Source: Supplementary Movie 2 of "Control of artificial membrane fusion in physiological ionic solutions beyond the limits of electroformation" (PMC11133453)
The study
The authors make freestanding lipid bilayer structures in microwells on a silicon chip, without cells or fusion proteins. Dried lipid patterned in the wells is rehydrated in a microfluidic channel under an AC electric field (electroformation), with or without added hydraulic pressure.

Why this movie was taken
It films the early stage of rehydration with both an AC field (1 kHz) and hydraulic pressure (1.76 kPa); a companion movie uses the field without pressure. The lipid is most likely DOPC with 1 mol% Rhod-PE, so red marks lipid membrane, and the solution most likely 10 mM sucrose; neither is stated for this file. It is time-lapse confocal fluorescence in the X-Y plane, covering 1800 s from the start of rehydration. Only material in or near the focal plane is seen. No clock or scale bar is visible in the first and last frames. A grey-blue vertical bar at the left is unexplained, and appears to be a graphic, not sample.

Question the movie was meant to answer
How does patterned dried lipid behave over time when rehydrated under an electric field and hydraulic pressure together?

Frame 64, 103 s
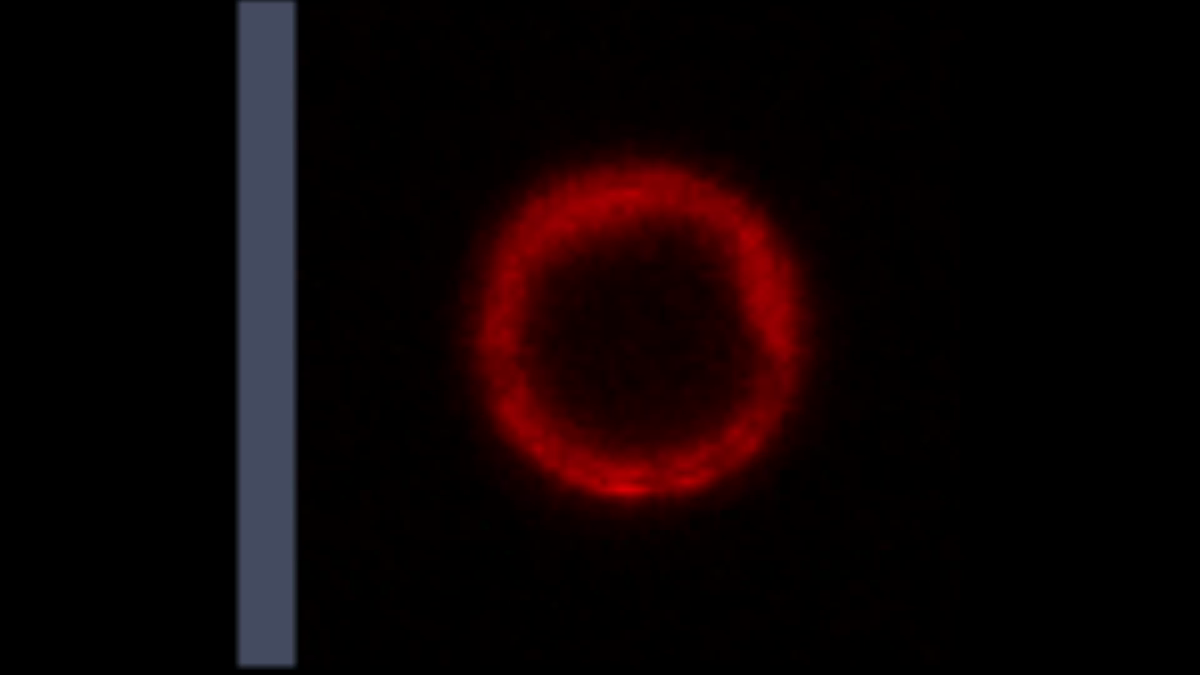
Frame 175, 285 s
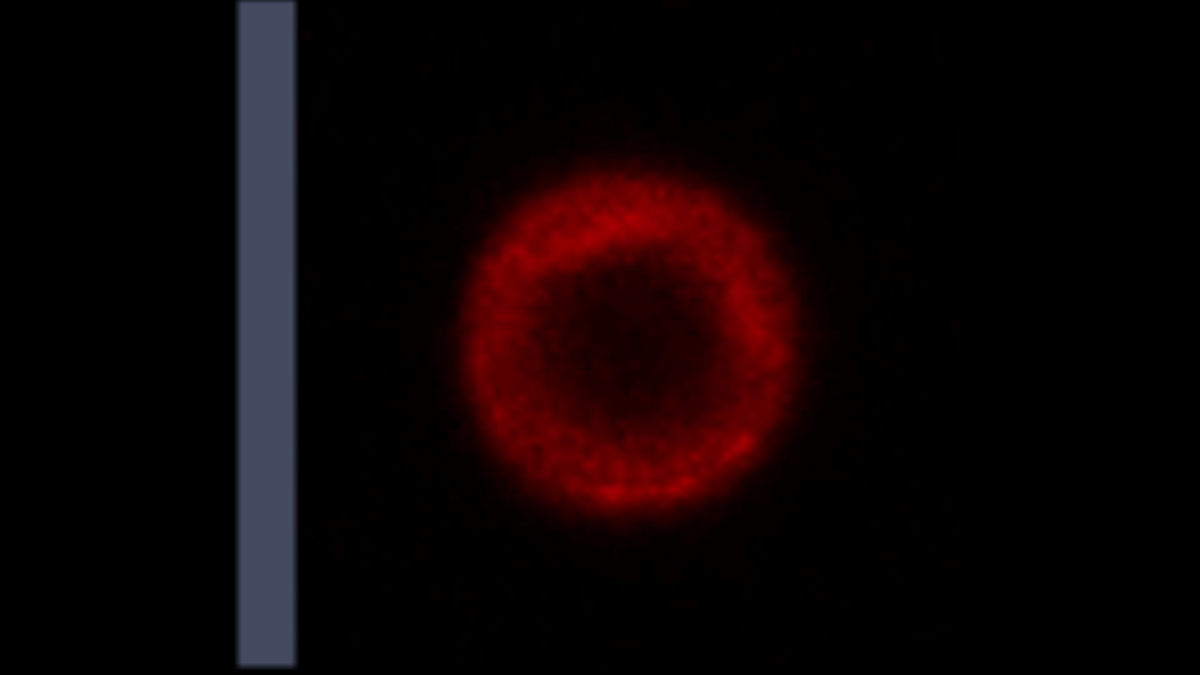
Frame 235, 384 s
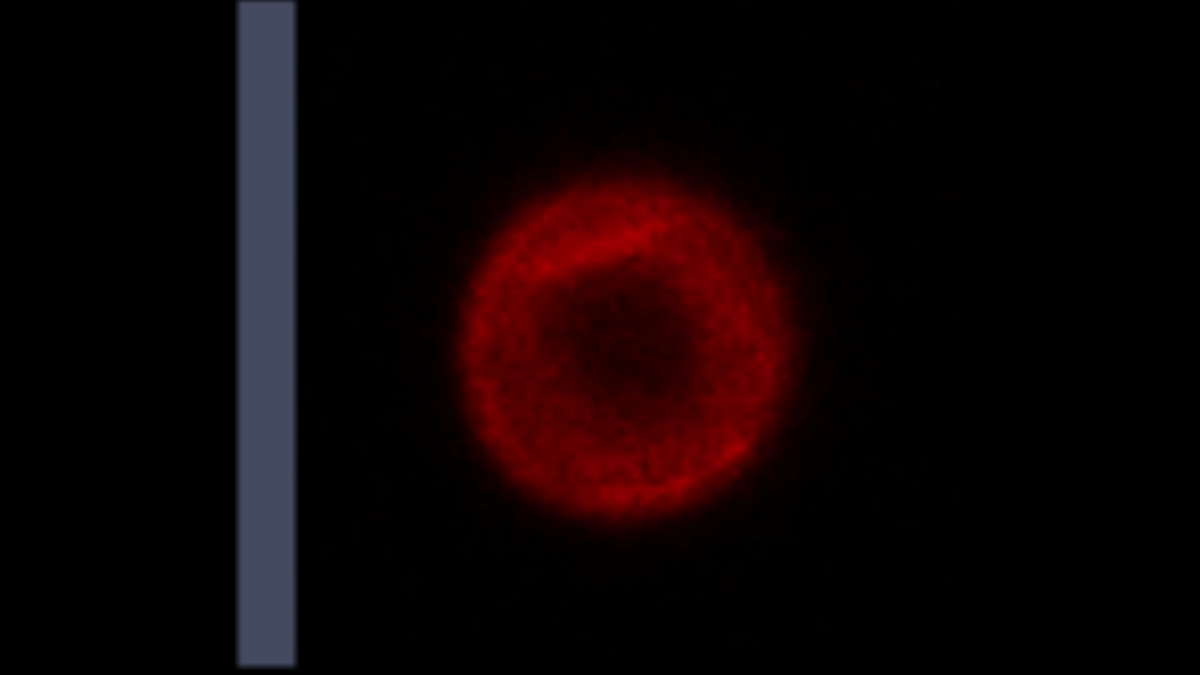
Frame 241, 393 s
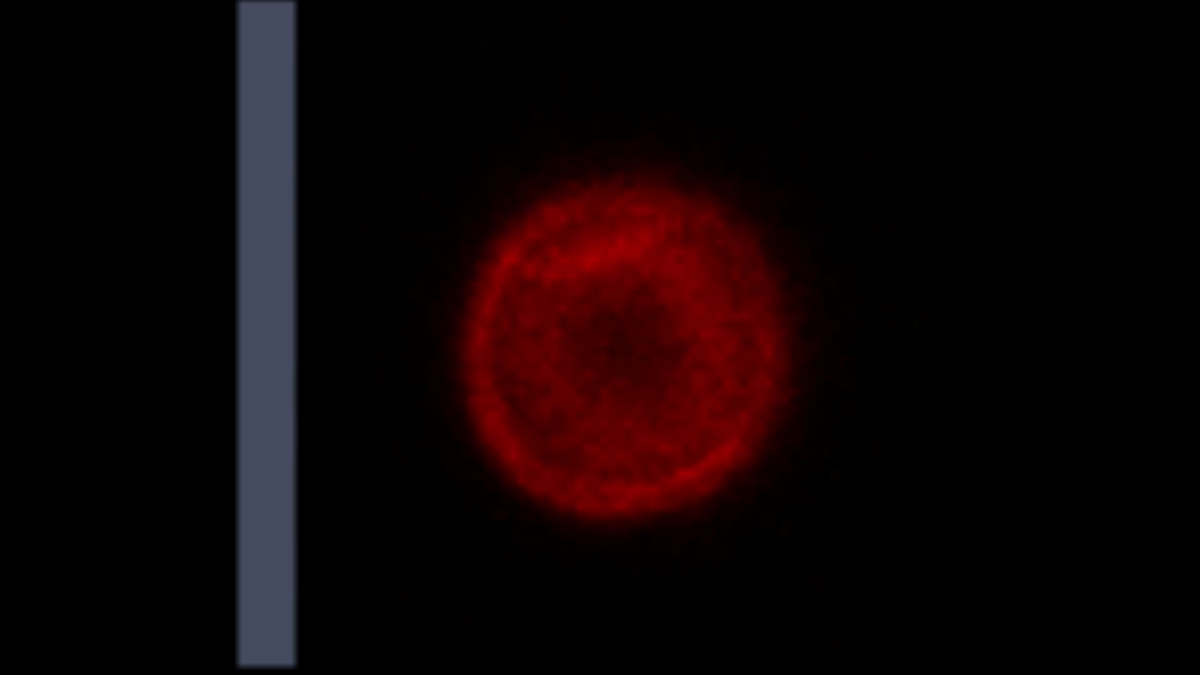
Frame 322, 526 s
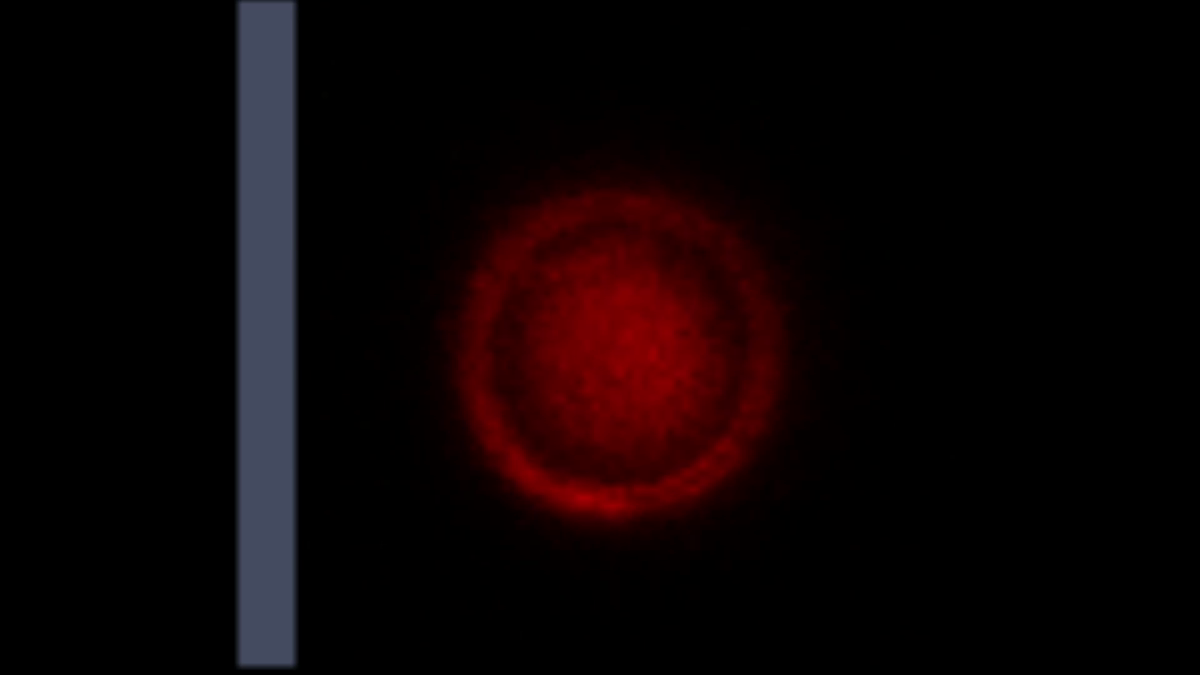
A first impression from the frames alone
Two straight facets recur at fixed positions on an otherwise round membrane swell, possibly remnants of incomplete fusion. Seen: the inner edge is flattened along two chords, one upper-left and one on the right, already at 102 s. The upper-left chord carries a bright streak near 384, 546 and 684 s. The facets fade in the sharpest states (1308, 1436 s) and return at the same ring angles, with the right one clear again at 1667-1800 s. Near the crown-like states the streak seems to lie slightly farther inward, as an inclined surface would. Established: free fluid bilayer under tension tends to round up, so a lasting straight edge needs a constraint such as a shared wall, a fold or adhered lamellae. Inference: two chords meeting at an angle could mark small residual compartments between the main swell and the well wall, left by incomplete fusion. They may resemble the straight walls described for the field-only movie.

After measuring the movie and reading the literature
Flat, bright side on a merged lipid swelling
In one filmed well, a lipid swelling that should be round is flattened on two sides for much of half an hour; one side shows a bright streak whose position depends on how high the microscope seems to cut through the dome, and whether it is a leftover of incomplete merging cannot be told from this movie.

The tests that would settle this, a z-stack, a soluble dye and more wells at the same pressure, cannot be run on the published files. So the cause stays untested, and all that follows concerns one well.

When dried lipid in a small well is wetted under an electric field, several swellings rise and press together; with pressure they are said to merge into one. The question is whether the merged dome in Movie 2 still carries flat sides left by unfinished merging.

The flats are real but shallow. The inner edge is pushed inward at the top (about 105 degrees) in about 147 of 173 usable segments and on the right (about 16 degrees) in 148 of 173, while the ring drifts 90 pixels. Mean depth is near the resolution limit. Neither flat is always there: the right one is missing at frames 120-199, the upper one at 877-910, and in the early thick-rim frames other sectors deviate as much. The right flat survives the sharpest state, unlike the first reader's account. The bright upper streak is clearly straight in two groups of frames, 241-260 and 333-345 (7 segments).

The streak's wandering follows apparent section height. Its radius tracks the brightness of the centre (rank correlation -0.96), and one path out retraces the path in, with mean error 1.2 pixels over 28 segments. Part of that correlation is simple ring thinning, and height itself was not measured. A stable, steep face on the dome fits best; any fixed lopsided dome would also retrace. The caption's remark that the membrane passes through the focal region agrees.

What made the face is open. Movie 1, without pressure, shows straight walls reaching the rim, as do lower-pressure wells in Supplementary Fig. 5, so a leftover wall is possible. Yet no closed side chamber is seen, and at frames 241-345 the streak dims before it reaches the wall ring; at 223-239 it does not clearly do so. Lipid clinging unevenly to the wall explains the same pixels and fits the crescent and notch in Fig. 2a. Well shape or optics is hard to dismiss for the right flat: outer outlines of the two movies correlate at 0.77, though inner flats do not follow them (0.10).

The nearest opened paper is the source itself. It prints similar irregular outlines without discussing them, and its model assumes rotational symmetry. Fig. 1d, finished wells at this pressure, was not opened. What is new is only the measurement of a known kind of irregularity.

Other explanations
1. Incomplete-fusion remnant (first reader), about 25%, untested. For: Movie 1 shows straight septa meeting the rim without pressure (1 of 1 movie); Supp. Fig. 5b counts double swells just below 1.76 kPa. Against: no closed cell, second dome or fusion step seen; the start of rehydration (before frame 63) is not visible; Supp. Fig. 5b shows essentially all single at 1.76 kPa.
2. Lipid ridge or adhered lamellae at the wall, about 50%, untested. For: extra brightness; the right flat stays at the wall in the lowest section; Fig. 2a at 600 s has a broad bright crescent with a nearly straight side, and a notch afterwards. Against: those images look saturated and their well identity is unknown; the upper flat disappears at 877-910.
3. Well shape or optics, about 15% for the upper flat, about 25% for the right one. For: outer contours of the two movies correlate at 0.77; flats are at the resolution limit; the right flat persists in the sharpest state. Against: Movie 2's inner profile does not follow Movie 1's outer contour (r = 0.10; both from 18 sector means); the upper flat vanishes at 877-910. No empty or reference well was filmed.
4. Noise, compression or drift, under 3%: recurs in about 147 and 148 of 173 segments while the ring drifts about 90 px.
5. Real-time relaxation of the upper flat: disfavoured, not excluded. It is absent at 877-910 and back at 1000-1103 (curvature 0.73, depth 4-6 px).

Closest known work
Nearest, opened: PMC11133453 (source). Same: same device and pressure, non-round inner outline in Fig. 2a, straight walls between swells at lower pressure. Different: no facet on the single dome is described or measured. What is left as new is only the measurement: two fixed-angle flats and a streak tied to apparent section height, in one well.
PMC5374201 (opened, passages): docked or hemifused giant vesicle pairs, with proteins; persistent contact between unmerged compartments, but no well and no dome.
PMC12716198 (opened, passages): hydrated lipid films give buds and foam-like mesophases; related packing of swells, no dome facet.
PMC7756778, PMC12550850 (not opened): vesicle shape set by traps or adhesion.
Six searches gave no closer report; they match titles and abstracts of openly licensed papers only.

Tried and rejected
Fixed position in the camera frame: rejected, the flats ride with a ring that drifts about 90 px. Streak as a concentric arc: rejected for frames 241-345, not for frames 63-117 or after 450. Time as driver of ridge radius: weaker than centre/ring brightness (0.79 against -0.96). The 50% edge measure fails when the centre is bright, so 20 of 193 segments were left out. Closed compartment as a distinct patch behind the streak: not found. Positive control: the same kind of line fit on Movie 1's visible septum, 2 pieces in each of 3 frames, gives rms 1.1-2.8 px. Claim dropped on recheck: that both flats are present throughout; each is missing in at least one block.

